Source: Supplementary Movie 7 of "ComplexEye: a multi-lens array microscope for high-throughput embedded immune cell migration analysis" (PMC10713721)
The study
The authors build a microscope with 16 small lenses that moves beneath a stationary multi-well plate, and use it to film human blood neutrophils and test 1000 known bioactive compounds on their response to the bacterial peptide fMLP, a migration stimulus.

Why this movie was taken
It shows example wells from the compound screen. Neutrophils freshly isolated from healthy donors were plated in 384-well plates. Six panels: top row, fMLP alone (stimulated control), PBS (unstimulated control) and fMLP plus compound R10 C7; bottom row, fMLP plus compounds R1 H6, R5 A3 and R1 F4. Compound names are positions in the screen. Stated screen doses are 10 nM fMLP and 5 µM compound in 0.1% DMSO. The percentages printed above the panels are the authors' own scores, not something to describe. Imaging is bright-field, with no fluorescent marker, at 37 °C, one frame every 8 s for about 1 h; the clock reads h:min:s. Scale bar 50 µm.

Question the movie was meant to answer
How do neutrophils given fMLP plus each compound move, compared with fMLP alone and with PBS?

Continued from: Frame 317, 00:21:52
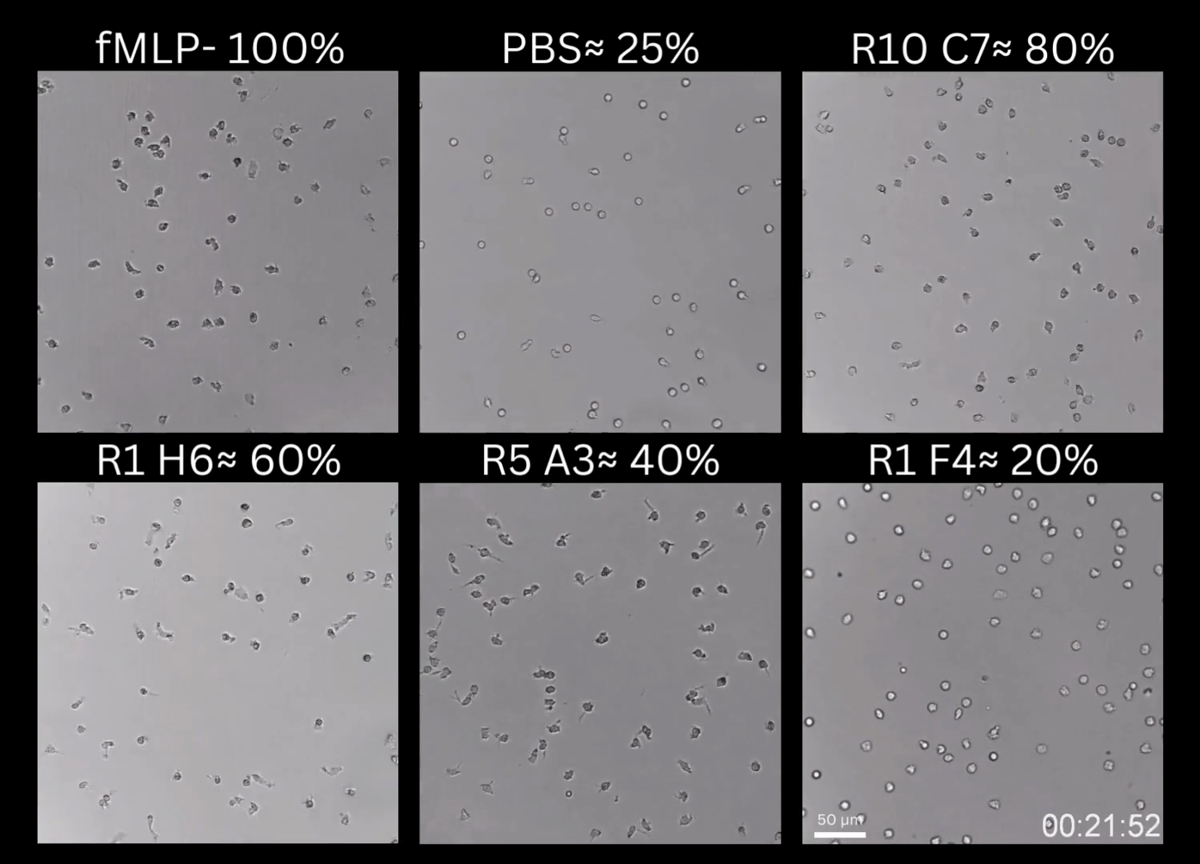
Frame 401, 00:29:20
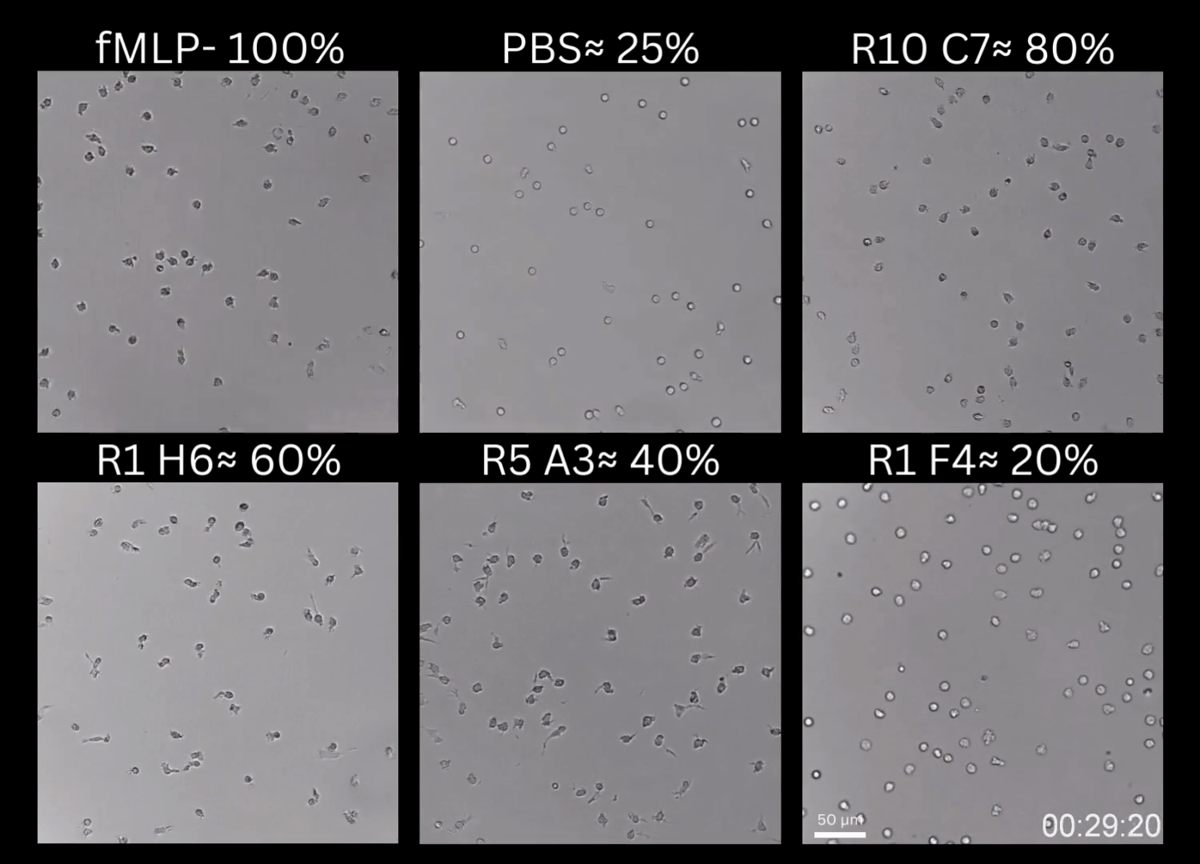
The R5 A3 neutrophils are losing the ability to travel. Over these seven minutes the share moving more than 6 µm in two minutes falls from about two in five to one in five, while tails stay common. Near the upper edge of their well, one cell carries a forked tail and its body hardly moves for almost four minutes, as if two rear attachments hold it at once. Failed adhesion release or weak RhoA–myosin contraction could each leave such strands, and a fading front would also slow the cells.

R10 C7 cells change the opposite way: about half now travel that far, up from a third before 20 min, and the parked row has partly dispersed. The compound's hold on locomotion is easing, perhaps because signalling adapts or less drug remains active.

R1 H6 cells keep relocating. The long bridged body is gone and new tails have appeared elsewhere, so rear release is slow but does occur; two dense, round cells stay parked. R1 F4 cells keep their sites, some becoming lobed; even a lobed cell that creeps gains only about one cell length, so useful traction is rare and weak.

fMLP cells reshuffle into a new, loose central group, perhaps by chance or through cell-to-cell signals, while round PBS cells hold position.

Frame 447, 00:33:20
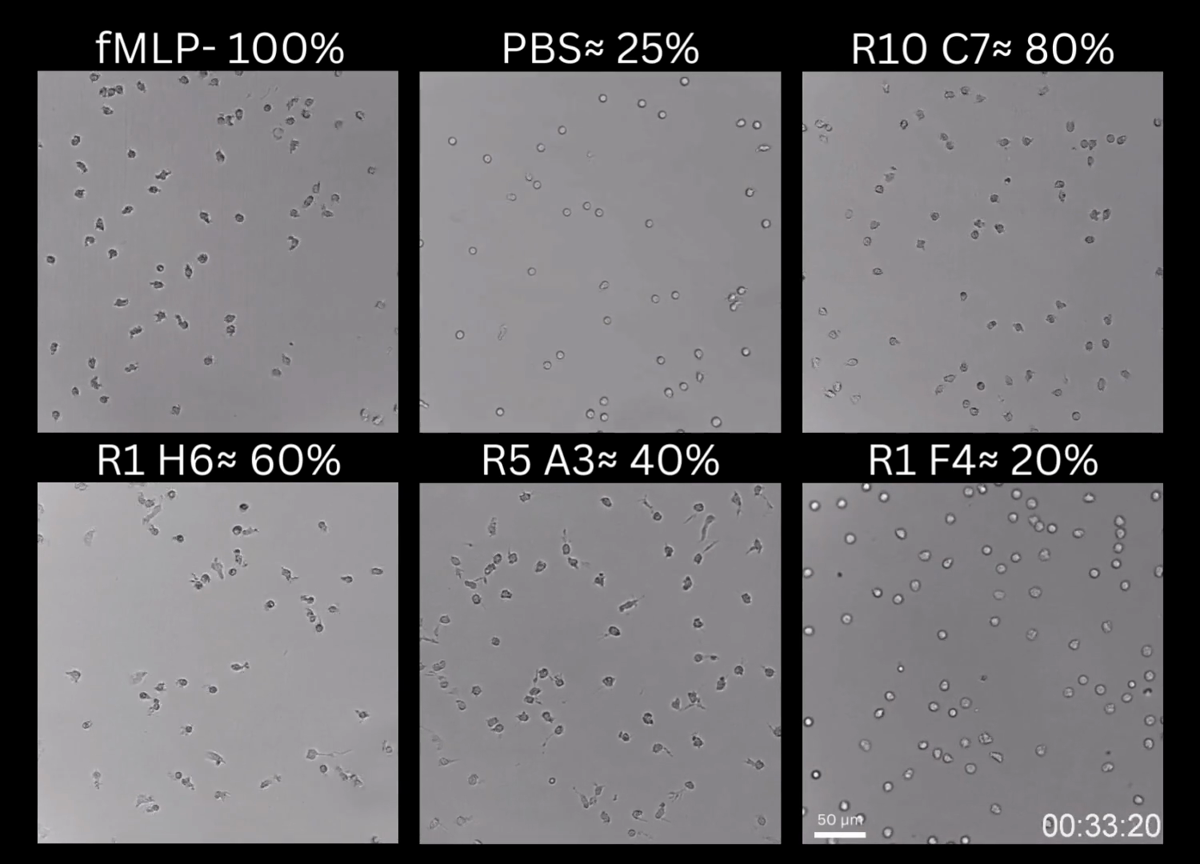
The fMLP neutrophils did not sustain the loose central group: it loosened within about a minute, its members leaving in different directions. A lasting swarm would have tightened and recruited cells, so this gathering was probably a chance crossing of chemokinetic paths, and I would now give less weight to my suggestion of cell-to-cell signalling. The cells stay short, with front and rear still coupled.

Most R5 A3 cells now stay put, only about one in eight moving more than 6 µm in two minutes. The fork-tailed cell keeps its site while the two prongs give way to a single strand and a side projection, so losing part of the fork does not set it free. Nearby, a different cell, pale and flat, slides away from a tailed neighbour and is drawn out to nearly three cell lengths. Its front evidently still pulls while its rear holds.

R1 H6 cells relocate and form new groups, with a fresh long tail on one cell; at least one dense, round cell stays parked. R10 C7 again mixes movers with stationary cells, about half and half. Most R1 F4 cells still ripple in place.

In PBS, round cells hold position while a few spontaneously active ones gather beside a neighbour, perhaps through adhesion.

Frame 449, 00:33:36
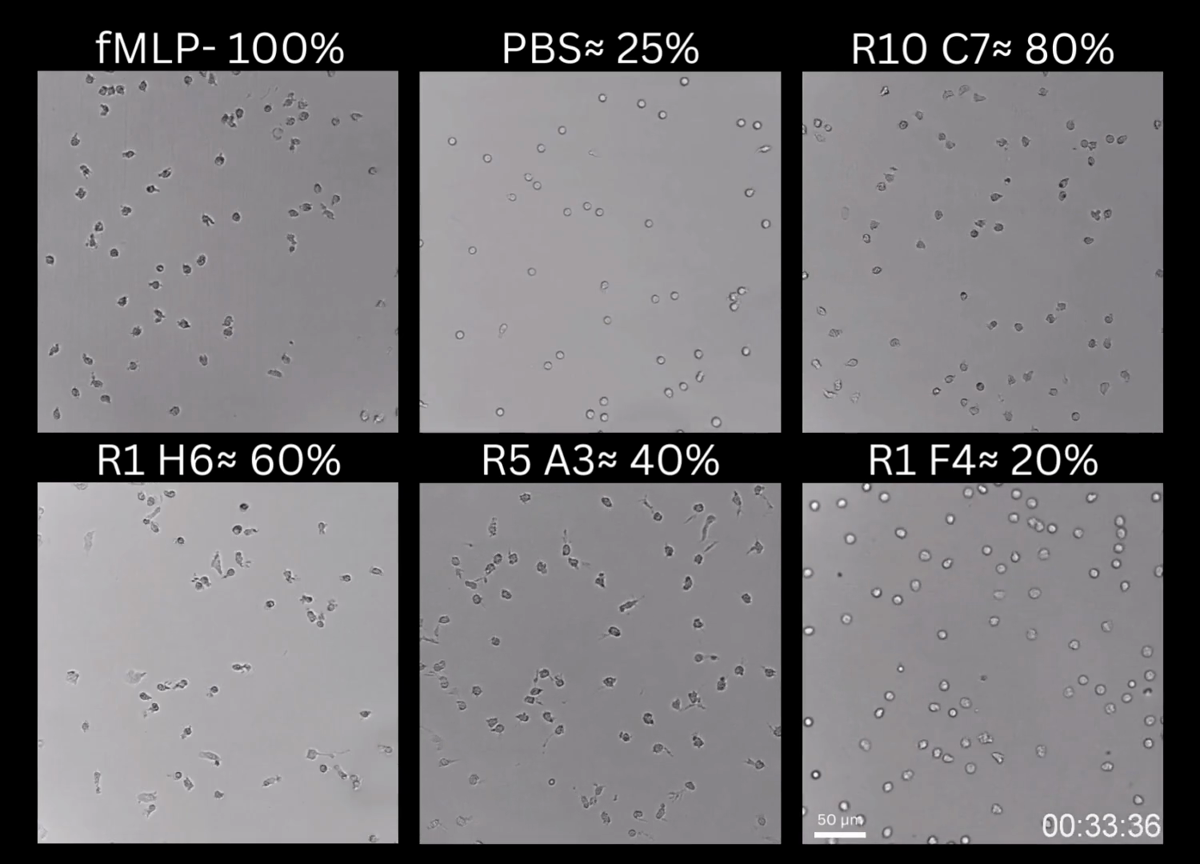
The fMLP neutrophils are still crawling, mostly by less than a body length in 16 s and in no shared direction, while R5 A3 cells barely move. R5 A3 tails and the long, drawn-out body near the top of their well persist almost unchanged, as expected if rear attachments hold, though so short an interval cannot exclude slow crawling.

R1 H6 cells remain the more dynamic of the two tailed populations. Several pale, flattened cells reshape or extend, probably through actin-driven spreading, and the long tail near the lower right appears shorter while its body stays nearly in place. That fits slow retraction or partial detachment of the rear, although a thin tail can also fade with focus.

R1 F4 cells keep their sites, including the lobed one, with only subtle edge changes. R10 C7 cells make small moves. Round PBS cells stay put; one irregular, flattened cell becomes more compact, so spontaneous shape change continues without stimulation.

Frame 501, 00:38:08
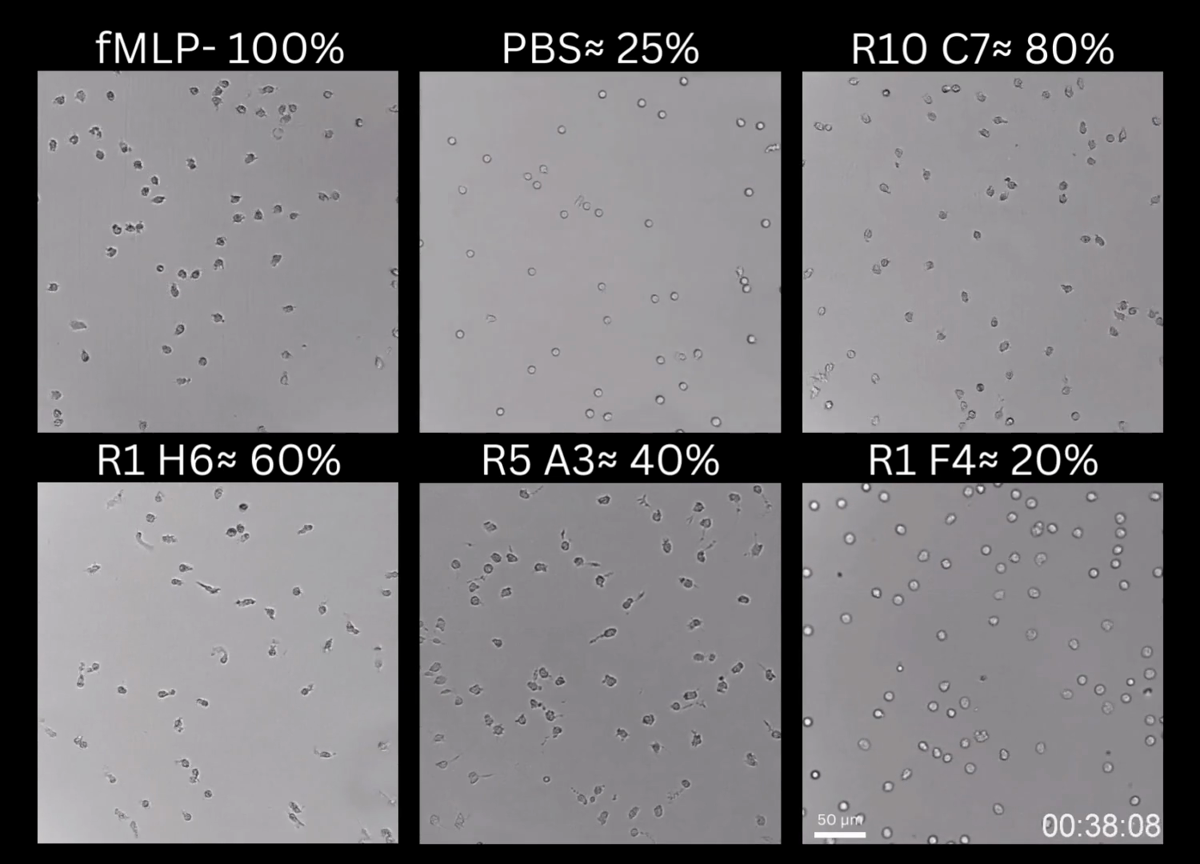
The R10 C7 neutrophils now come close to fMLP cells in how they travel. Over four and a half minutes, nearly three in five move more than 6 µm in two minutes, about twice the early share, and they do so in several directions while staying short. Front advance and rear release therefore seem largely intact, and the former parked row no longer represents this population; whatever held these cells back has mostly worn off.

The R5 A3 cells hold most of their sites. The long, drawn-out body near the top has shortened almost where it lay into a compact cell with a thin strand, so that cell could still contract. Near the middle, however, a compact cell's thin process lengthens although its body hardly moves. Some "tails" may therefore be extended protrusions rather than rears left behind, which softens my anchoring account. Several older tails turn beaded or frayed, probably as inert remnants stuck to the plate.

R1 H6 cells disperse and form new elongated shapes beside the same two dense, parked cells. Nearly all R1 F4 cells keep their places, and lobed ones become rounder, as if protrusions are reversible but rarely produce travel. Most PBS cells stay round and still, with a few spontaneous movers.

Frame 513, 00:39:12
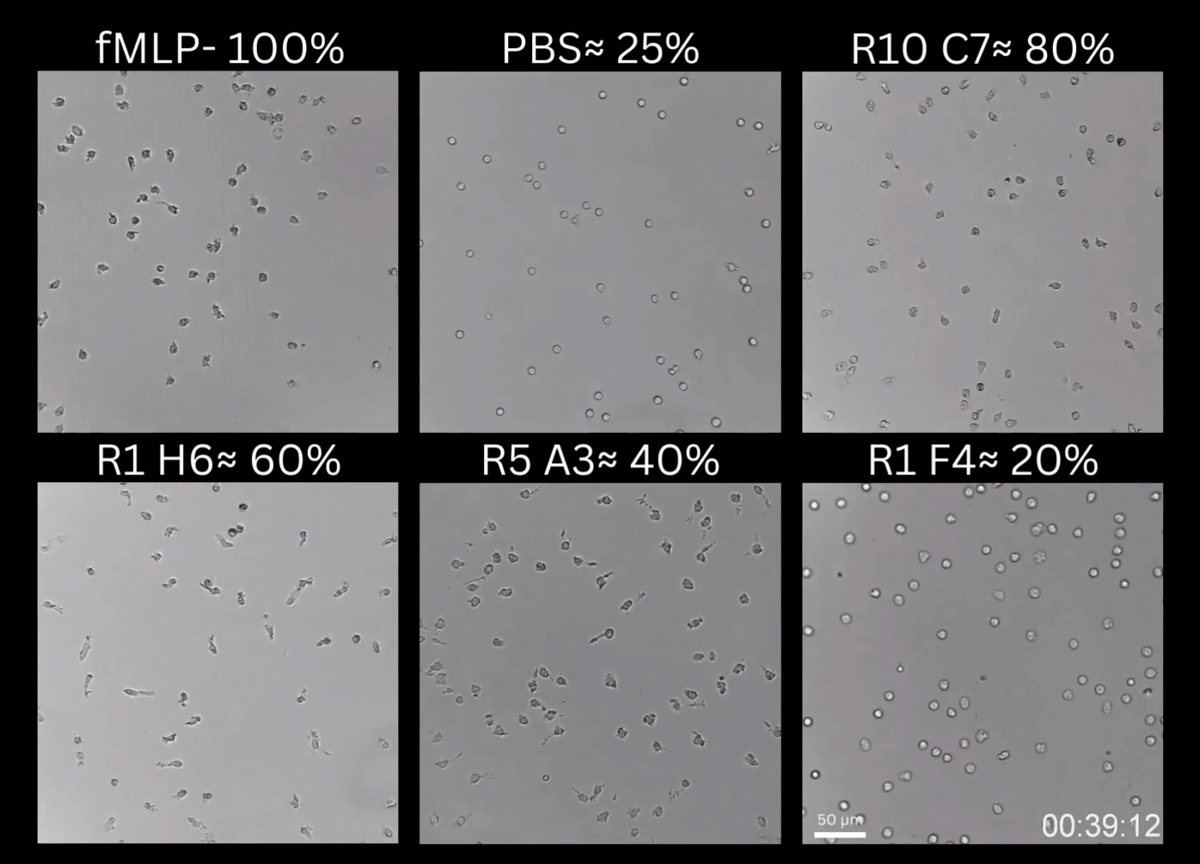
The R1 H6 neutrophils can extend faster than their bodies follow. Over this minute, one cell left of the well's centre keeps its dense body nearly in place while a pale process grows from one side. That process is probably an actin-driven protrusion, not a rear left behind, so, as with R5 A3, not every "tail" here means slow detachment. Other R1 H6 cells also lengthen. Nearer the middle, a body that stays stretched for most of the minute becomes short in the last few seconds, consistent with sudden rear release or contraction, although an adjoining cell pulling away could look similar.

R5 A3 cells scarcely move, and most tails persist, so weak forward drive, held attachments or both remain plausible. fMLP cells relocate widely, one with a short tail, showing that tails also occur without a compound. R10 C7 cells keep travelling. R1 F4 cells ripple in place; in PBS, only the few flattened, active cells visibly move or reshape.

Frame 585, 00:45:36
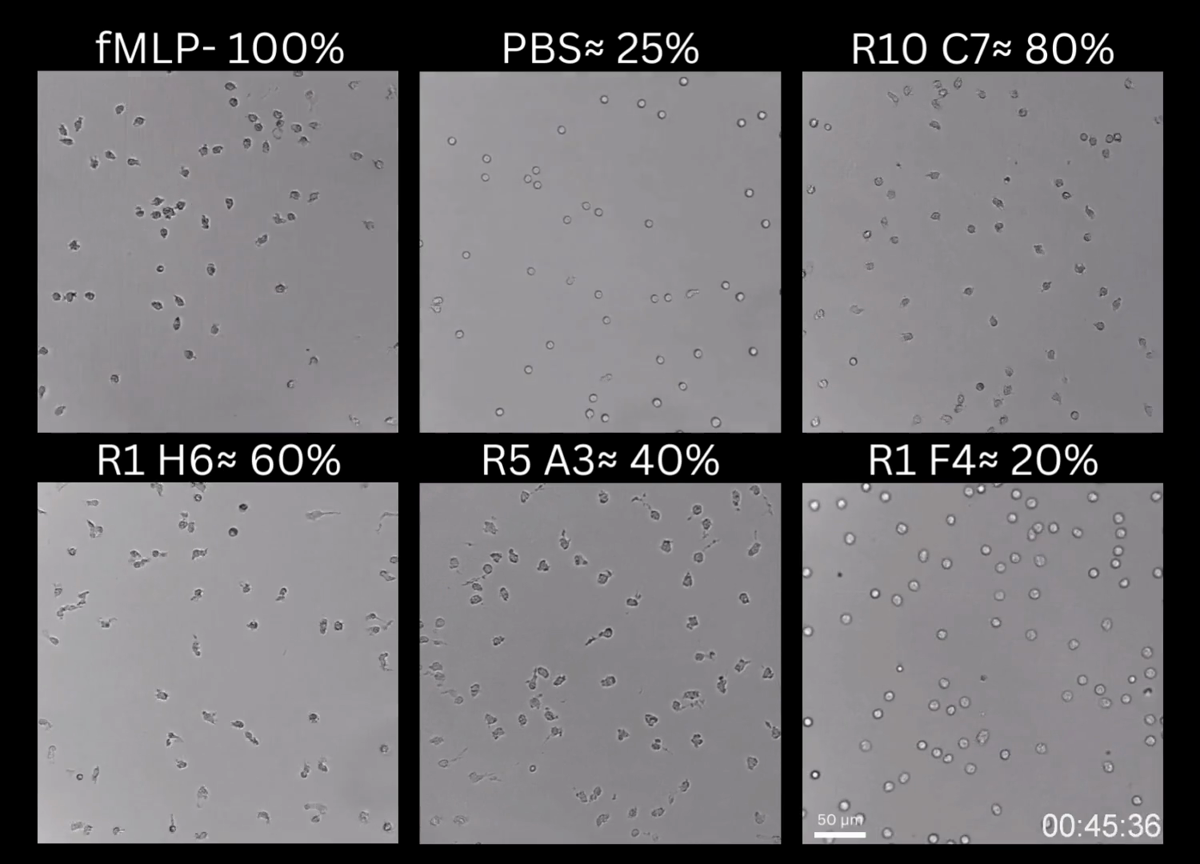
The fMLP neutrophils keep forming and losing loose groups. A cluster gathers below the middle of the well by about 42 min and breaks up, then another forms left of centre by the end, its members still short and separately outlined. Recurring, dissolving groups fit chance crossings of chemokinetic paths, though brief attraction or adhesion is possible. One small round cell has kept the same site and shape since clock zero while its neighbours crawl past. It may be an unresponsive neutrophil, but a dead cell or a contaminating blood cell would look the same.

R5 A3 cells refine the anchoring idea. Several tails shorten, break into beads or vanish although the bodies stay almost in place, while one cell near the middle keeps its tail. Contraction or loss of the tail therefore does not by itself restore travel, and weak or unstable front drive probably contributes.

R1 H6 cells disperse widely; one near the upper right carries a fresh long tail, and two dense cells remain parked. R10 C7 cells also relocate while staying short. R1 F4 cells keep nearly all their sites. In PBS, a few active cells move among stationary round ones.

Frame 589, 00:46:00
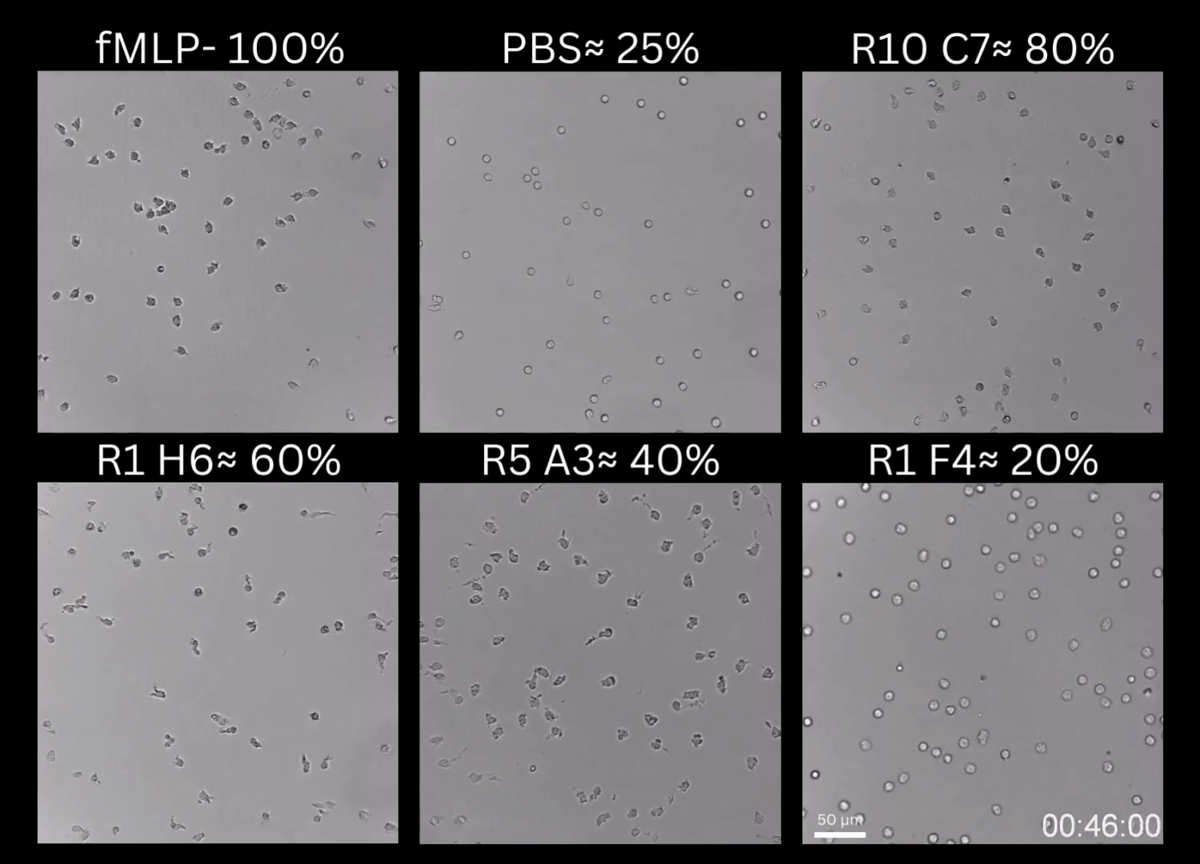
The R1 H6 neutrophils are remodelling their shape and contacts faster than they travel. Below the middle of the well, a pale cell lengthens toward a dense neighbour until the two nearly touch, while a third cell that had been beside that neighbour edges away. Front extension therefore still works, probably through actin growth, and contacts are brief. Near the upper left, an irregular clump resolves into two compact cells side by side, so cortical contraction is probably available too. The tailed cell near the upper right advances only slightly and keeps its tail, consistent with slow rear detachment. The well's brief darkening again has no matching cell response.

fMLP cells move by about a body length or less, and the group left of centre packs a little closer; 24 s is too short to call this attraction rather than crossing paths. R10 C7 cells make similar small moves. R5 A3 tails persist on nearly stationary bodies, while R1 F4 and PBS barely change.

